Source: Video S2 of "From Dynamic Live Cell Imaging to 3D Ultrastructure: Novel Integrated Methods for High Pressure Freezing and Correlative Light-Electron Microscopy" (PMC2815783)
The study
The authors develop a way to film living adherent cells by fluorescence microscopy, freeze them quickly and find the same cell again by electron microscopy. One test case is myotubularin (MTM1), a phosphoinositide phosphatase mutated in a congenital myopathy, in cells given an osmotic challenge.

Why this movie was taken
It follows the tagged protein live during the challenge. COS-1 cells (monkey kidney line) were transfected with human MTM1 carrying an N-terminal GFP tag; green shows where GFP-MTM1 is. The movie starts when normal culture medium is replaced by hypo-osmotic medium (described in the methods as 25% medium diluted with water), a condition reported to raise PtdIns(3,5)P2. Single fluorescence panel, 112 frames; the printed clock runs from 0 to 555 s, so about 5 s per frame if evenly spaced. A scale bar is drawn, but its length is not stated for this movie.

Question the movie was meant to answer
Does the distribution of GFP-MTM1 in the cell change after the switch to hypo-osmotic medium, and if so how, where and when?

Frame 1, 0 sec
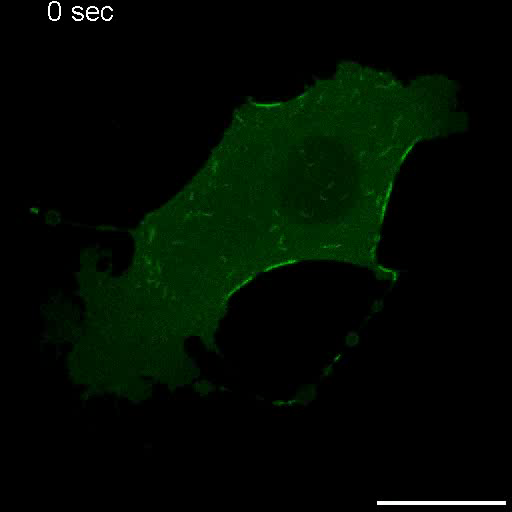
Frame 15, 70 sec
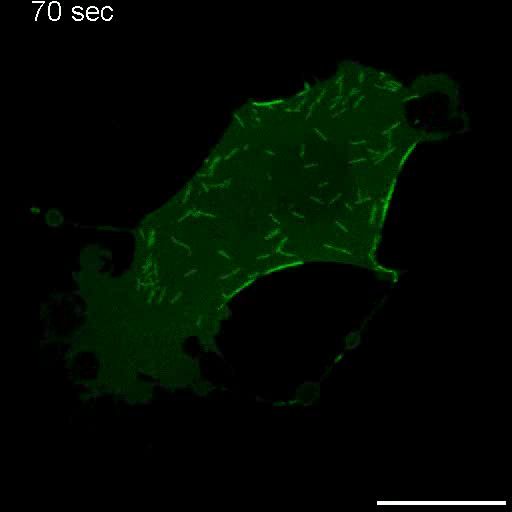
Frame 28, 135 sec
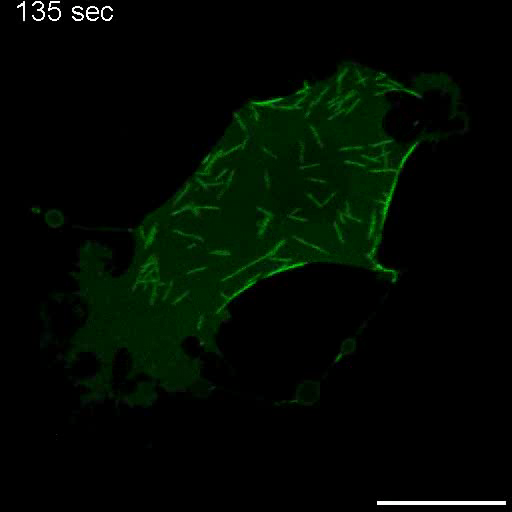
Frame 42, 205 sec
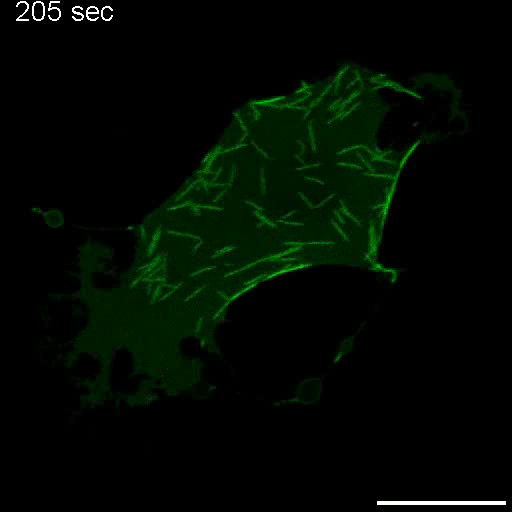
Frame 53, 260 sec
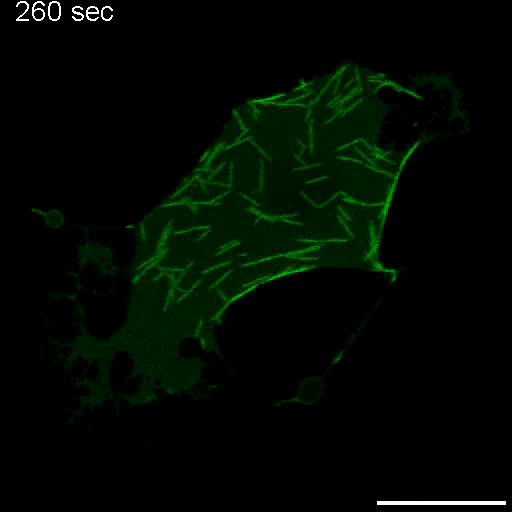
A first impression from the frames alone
Rods form in the cell body but not in most of the MTM1-containing lamella. Seen: at the start the spread lamella holds ample diffuse GFP-MTM1, yet rods form densely up to its neck and almost none form in its outer expanse, even before clearing starts. MTM1-poor areas open mostly in this rod-free zone. Inference: available MTM1 is not sufficient. The rods need something restricted to the cell body, such as membrane reserve, endomembrane, thickness, a particular cortex or pre-existing seeds. The two responses may mark two mechanical or membrane territories of one cell.

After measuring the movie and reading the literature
Protein needles avoid one cell's flat skirt
In this swollen cell, needles of a tagged muscle-disease protein form on the raised part but almost none in its broad flat skirt, although the skirt contains the protein; a second cell shows the same contrast and a third does not, so this is not a general rule.

What failed comes first. No movie carries a membrane, adhesion, tension or volume marker, so no cause can be tested. A general height rule does not hold: using brightness before the shock as a stand-in for thickness, Video S4 has fewer needles where it is thicker (rho about -0.4), and Video S3 agrees only weakly (38).

The observation itself is real in this cell. Needles of GFP-MTM1 fill the raised part, including over the nucleus, and stop at the neck of the broad lower-left lamella. Needle length per 1000 px rises from 9 to 47 in the body and stays at 0-1.2 in uncleared lamella until frame 67, 3.7-5.4 later (11). The lamella is not empty: its signal is 30 against 43 at the start and 30 against 32 at 135 s. Needles pasted into it are recovered (11), and there are no repeated frames, saturation or large drift (38). Clear areas open mainly in needle-poor zones (6).

The contrast is present in 2 of 3 filmed cells. In Video S3 the right lamella carries 0-5 and the body 41-59 at later peaks (34). In Video S4 the left lamella is nearly bare (4.2; pasted needles are recovered, 38), but so is the body centre (1.6), and one low corner reaches 75 (34). Needles also lie in thin fibres of Video S2 from frame 1 (1), and in thin arms and protrusions in Figs 2C and S4 (20, 22). Needles are therefore not confined to the cell body, and "two territories" is untested.

The paper holds one direct clue. By landmark registration Fig S3B appears to be this same cell (28, 34); the paper does not say so. Its xz section then runs from lamella to nucleus and shows a thin sheet without needles at any height, with needles starting as the upper surface rises, and one ventral spot under the nucleus (26). This argues against lamella needles missed above focus, for one line through one cell. The text places needles at the plasma membrane and upper surface (13, 33); in the passages I read the bare lamella is not mentioned.

For this cell I favour a local surface or geometry limit at the lift-off line (about 40%). Smaller MTM1 supply beneath each patch of a thin sheet is the main rival (about 30%): the body loses 26% of diffuse signal by 135 s and the lamella 3%, though brightness-matched pixels still differ (11). Seeds present at frame 1 are possible (13%). "MTM1 alone is not sufficient" is supported, not proven, because brightness is not concentration in a thin sheet.

Interest is low to modest: three cells, and needles that the authors say are enhanced by the GFP tag (13). The next test is a z-stack with volume dye and membrane marker.

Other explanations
1) Supply: a thin sheet holds less cytosolic MTM1 under each patch of membrane. For: starting signal 30.5 against 43; body loses 26% of diffuse signal by frame 28, lamella 3%. Against: brightness-matched pixels still differ (11), rods form in dim lobes elsewhere (34), and the bright thick centre of Video S4 has almost none (1.6). Brightness is not concentration in a sheet thinner than the optical slice. About 30%. 2) Seeds: rods grow only where short rods already stood at frame 1 (9.2 body, 0 lamella). For: same territory throughout Video S2. Against: does not explain the seed territory. About 13%. 3) Chance layout of few nucleation sites in an individual cell, given that Video S4 differs; about 8%. 4) Two distinct mechanical or membrane territories (first reader): no marker, and Video S4 does not fit a cell-body requirement; about 6%. 5) Detection or focus artefact. Against: pasted-rod controls recovered in three movies (S2: 11; S3: 34; S4 left lamella 4.2 real, 22-52 pasted: 38) and a rod-free sheet in xz. About 3%.

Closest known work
PMC2815783 (source; passages and figures opened): nearest. Same cells; already places needles at the plasma membrane and upper surface, and its xz panel displays the bare sheet. Left as new: the measured exclusion from the lamella of this cell at comparable signal, its partial repeat, and the match of its limit to the lift-off of the dorsal surface. PMC3469422 (opened, keyword passages): MTM1 phosphatase-dead study, osmotic shock in yeast only, no needles in those passages; cites Laporte 2002 (MTM1 in plasma membrane ruffles), which I could not read. PMC8371123 (opened, keyword passages): swelling opens plasma membrane reserves; no MTM1 or lamella comparison in those passages. PMC5552771 (not opened, abstract only): caveolae flatten under hypo-osmotic tension. Search was limited to open papers.

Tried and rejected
A general thickness rule: brightness-as-height test came out against it in Video S4 and only weakly for it in Video S3 (38). First contrasts with border pixels gave spurious lamella hits; interiors were eroded (6, 11; 30, 34). Even eroded zones hold some border signal: Video S3 lower-right lobe reads 16.7 and Video S4 left lamella 11.8 before rods form (34). One mis-picked registration landmark (55 px error) was excluded, then re-read and tested as held-out (28, 34). Rods out of focus in the lamella: not supported by the xz section, one line only. Nucleus zone as an equal-brightness control (22.6 against 0 at frame 28): set aside, because the nucleus dims the slice.

